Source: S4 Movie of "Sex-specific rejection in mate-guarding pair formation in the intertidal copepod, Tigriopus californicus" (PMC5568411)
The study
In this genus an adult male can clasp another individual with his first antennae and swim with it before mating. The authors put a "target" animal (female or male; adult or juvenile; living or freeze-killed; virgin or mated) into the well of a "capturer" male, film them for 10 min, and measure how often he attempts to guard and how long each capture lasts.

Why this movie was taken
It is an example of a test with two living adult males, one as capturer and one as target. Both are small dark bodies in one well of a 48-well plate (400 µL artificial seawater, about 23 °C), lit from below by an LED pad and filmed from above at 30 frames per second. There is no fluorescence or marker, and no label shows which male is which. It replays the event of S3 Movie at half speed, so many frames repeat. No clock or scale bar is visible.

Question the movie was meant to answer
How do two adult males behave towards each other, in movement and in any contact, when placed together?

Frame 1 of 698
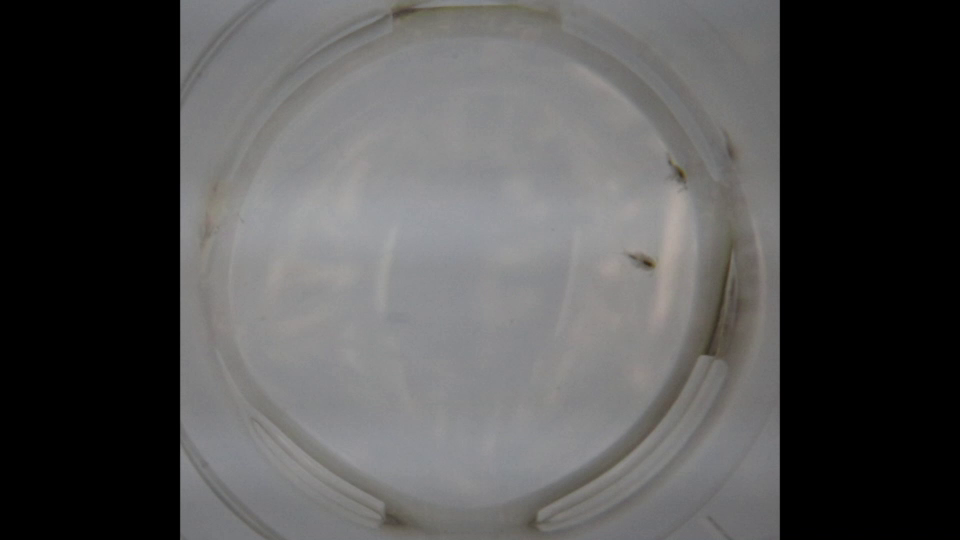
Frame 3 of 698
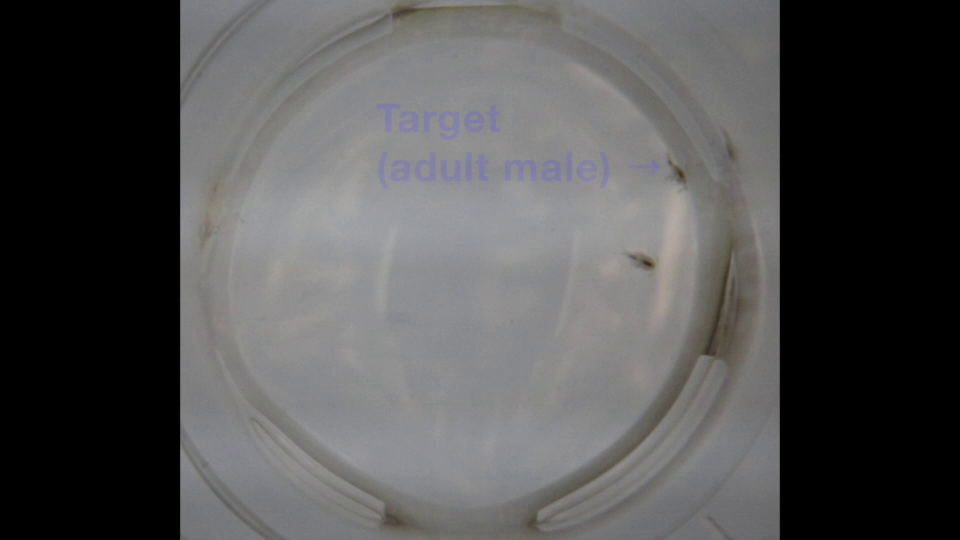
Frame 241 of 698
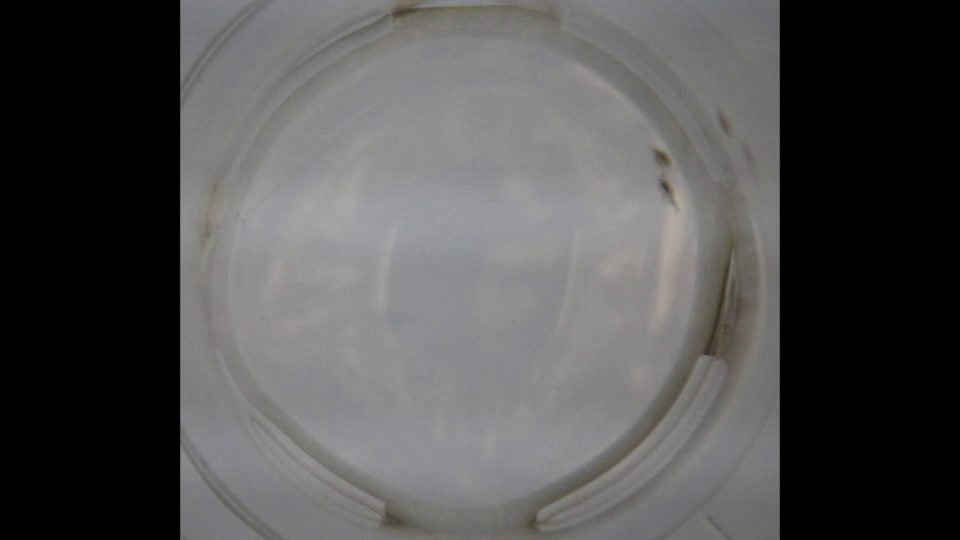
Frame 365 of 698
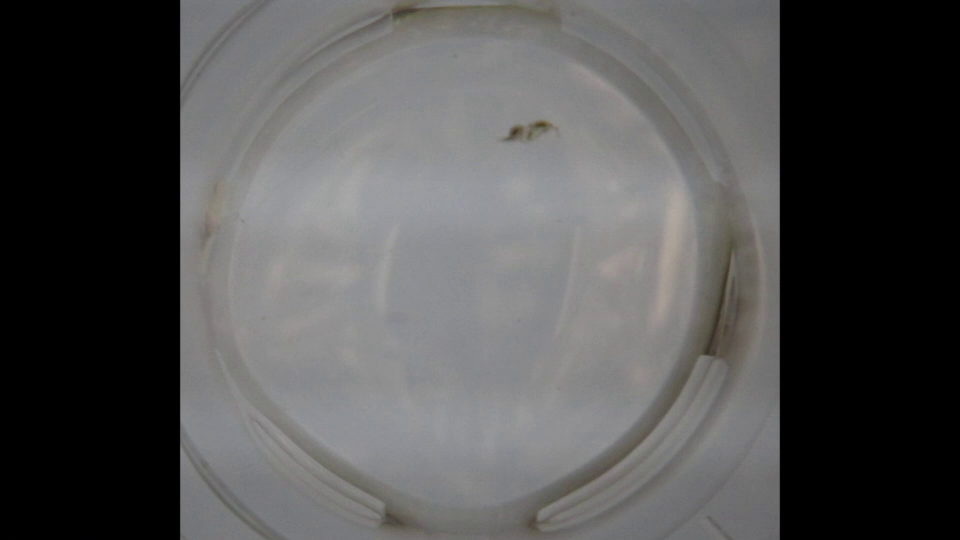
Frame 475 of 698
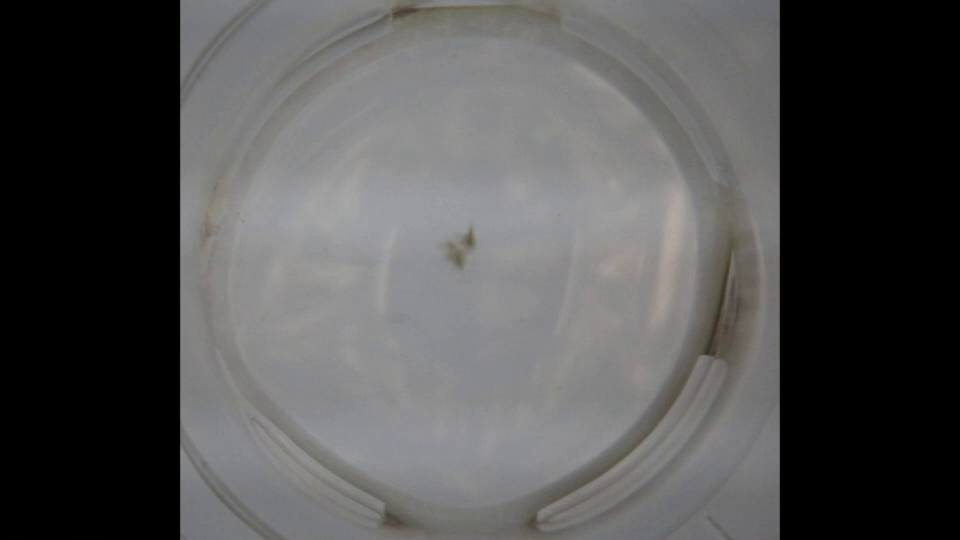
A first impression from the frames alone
The males may be joined front to front, with both abdomens outward, instead of one holding the other's hind body. Seen: in frames 319 to 378 the two males form an end-to-end chain. In frames 319 and 339 both are arched, and a narrow process points away from the join at each outer end, giving a nearly symmetrical arch in 339. Frames 358 to 378 also show narrow outer ends. If both narrow ends are abdomens, the males meet head to head, which would suit a mutual antennal grapple. My earlier notes favoured a head-to-tail hold because one male seemed to taper toward the join just after the burst and again while arched, so the two readings conflict. Established: both adult males carry grasping first antennae. Inference: either the grip changes between bursts, or the outer process of one male is his antennae and not his abdomen.

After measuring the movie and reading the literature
Linked copepod males look head-to-tail, not face-to-face
In this one filmed encounter, one male copepod appears to hold the other by the hind end, and the second "tail" that suggested a face-to-face grip is probably the held male's feelers, although shape measurements of the held male do not settle it.

The test this claim most needs, seeing which body part the antennal hooks grip, cannot be run on this movie, and some shape measurements went against my reading. The conclusion concerns one male-male event.

The first reader saw two linked males with a narrow process at each outer end and asked whether they were joined front to front. The chain and its two outer processes are real, and the real-speed copy shows them too.

By eye the two ends differ. The capturer's is a thick dark abdomen. The target's is short, pale and bent, like the pale process at his front before contact, while a thick taper like his earlier rear end enters the join. I infer that the pale process is antennae.

Measurement is firm for one animal only. The capturer's head is at the join in 35 of 36 frames by width and by darkness, and 36 by mass. For the target, darkness favours tail-at-join in 33 of 36, but that profile is almost symmetrical even when he is free. Width and mass favour the reverse in 23 and 22 of 36, and comparison with the tail-held female of S2 also favours the reverse, in 22 to 24 of 36. Bending and viewing angle may explain this, but I have not shown that.

Movement helps in the first burst: the left body leads in 5 of 5 moves, blunt end first. That it is the target rests on position and outline; automatic tracking swapped the labels there and colour fails in two frames. Later moves in the chain are neutral, 3 of 6 and 2 of 4. At 489-507 both abdomens trail in parallel as the pair swims, which suits a hold from behind by then. Two independent female events, S2 and S6, show the capturer's head at the target's tail.

The authors' S4 caption says that at 00:08 the capturer holds a caudal part of the target, then crawls along his back. This covers the start of the interval directly and the later chain by continuation. Fig 7 draws both animals facing the same way. Figs 2, 3 and 5 hold male-male data but show only frequency and duration.

One feature goes unmentioned: at first touch the target's front faces the capturer, and he is turned and leaving by frame 245. It precedes the linked phase.

I put a head-to-tail hold at about 85%. The front-to-front reading is not supported, but a changed grip after the unresolved coil at 289-303 is not excluded. Side-view film at higher magnification would decide it.

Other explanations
1. Head-to-head joining throughout 249-385, about 3%. For: two narrow outer ends; target width and mass profiles. Against: burst geometry, pale outer process, caption at 00:08.

2. Caudal grip first, then head-to-head after the coil at 289-303, about 6%. For: the coil hides the grip; every shape result against the caudal reading comes from 315-385; the caption's time precedes this. Against: pale outer process and thick taper at 319-353, and parallel abdomens by 489-507.

3. Hold elsewhere on the body, or swapped roles after the coil, about 6%. For: the grip point is not resolved and identity across the coil rests on a small colour difference. Against: the yellower animal is consistent within 311-385 (38/38) and 387-455 (35/35), but that sorting is by colour, so it is not independent.

4. Replay or compression artefact: excluded for the shapes by S3.

Seen, outside the claim: at first touch (229-241) the target's front end faces the capturer, and he is turned and leaving by 245, 1 event.

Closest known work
PMC5568411 (opened; source and nearest): the same event, called a caudal hold with dorsal crawling; differs from the proposed front-to-front grip. Left as new: nothing established; only the unmentioned frontal first touch, 1 event. PMC8096802 (opened at grasp, clasp and copulation terms): Tigriopus taxonomy, no pairing posture in the passages shown. PMC4029796 (not opened, abstract opening only): male-male clasping in Xenopus, another animal and posture. Seven searches gave no paper on head-to-head grappling in Tigriopus. The source cites T. japonicus male-male pairs (its ref. 24), not read.

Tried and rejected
Mass position relative to the join: the free target seen from the side is nearly symmetrical (0.51-0.56). Template matching: clear for the capturer, mixed for the target. Comparison with the S2 female: against my reading; my first report misread its direction in one place, corrected here. Tracking by nearest position through the burst: labels swap at 247, where both assignments cost about the same. Colour identity in the burst: unreliable at 249-251. Direction of travel after the burst: neutral. Whole-frame differences: dominated by flicker.

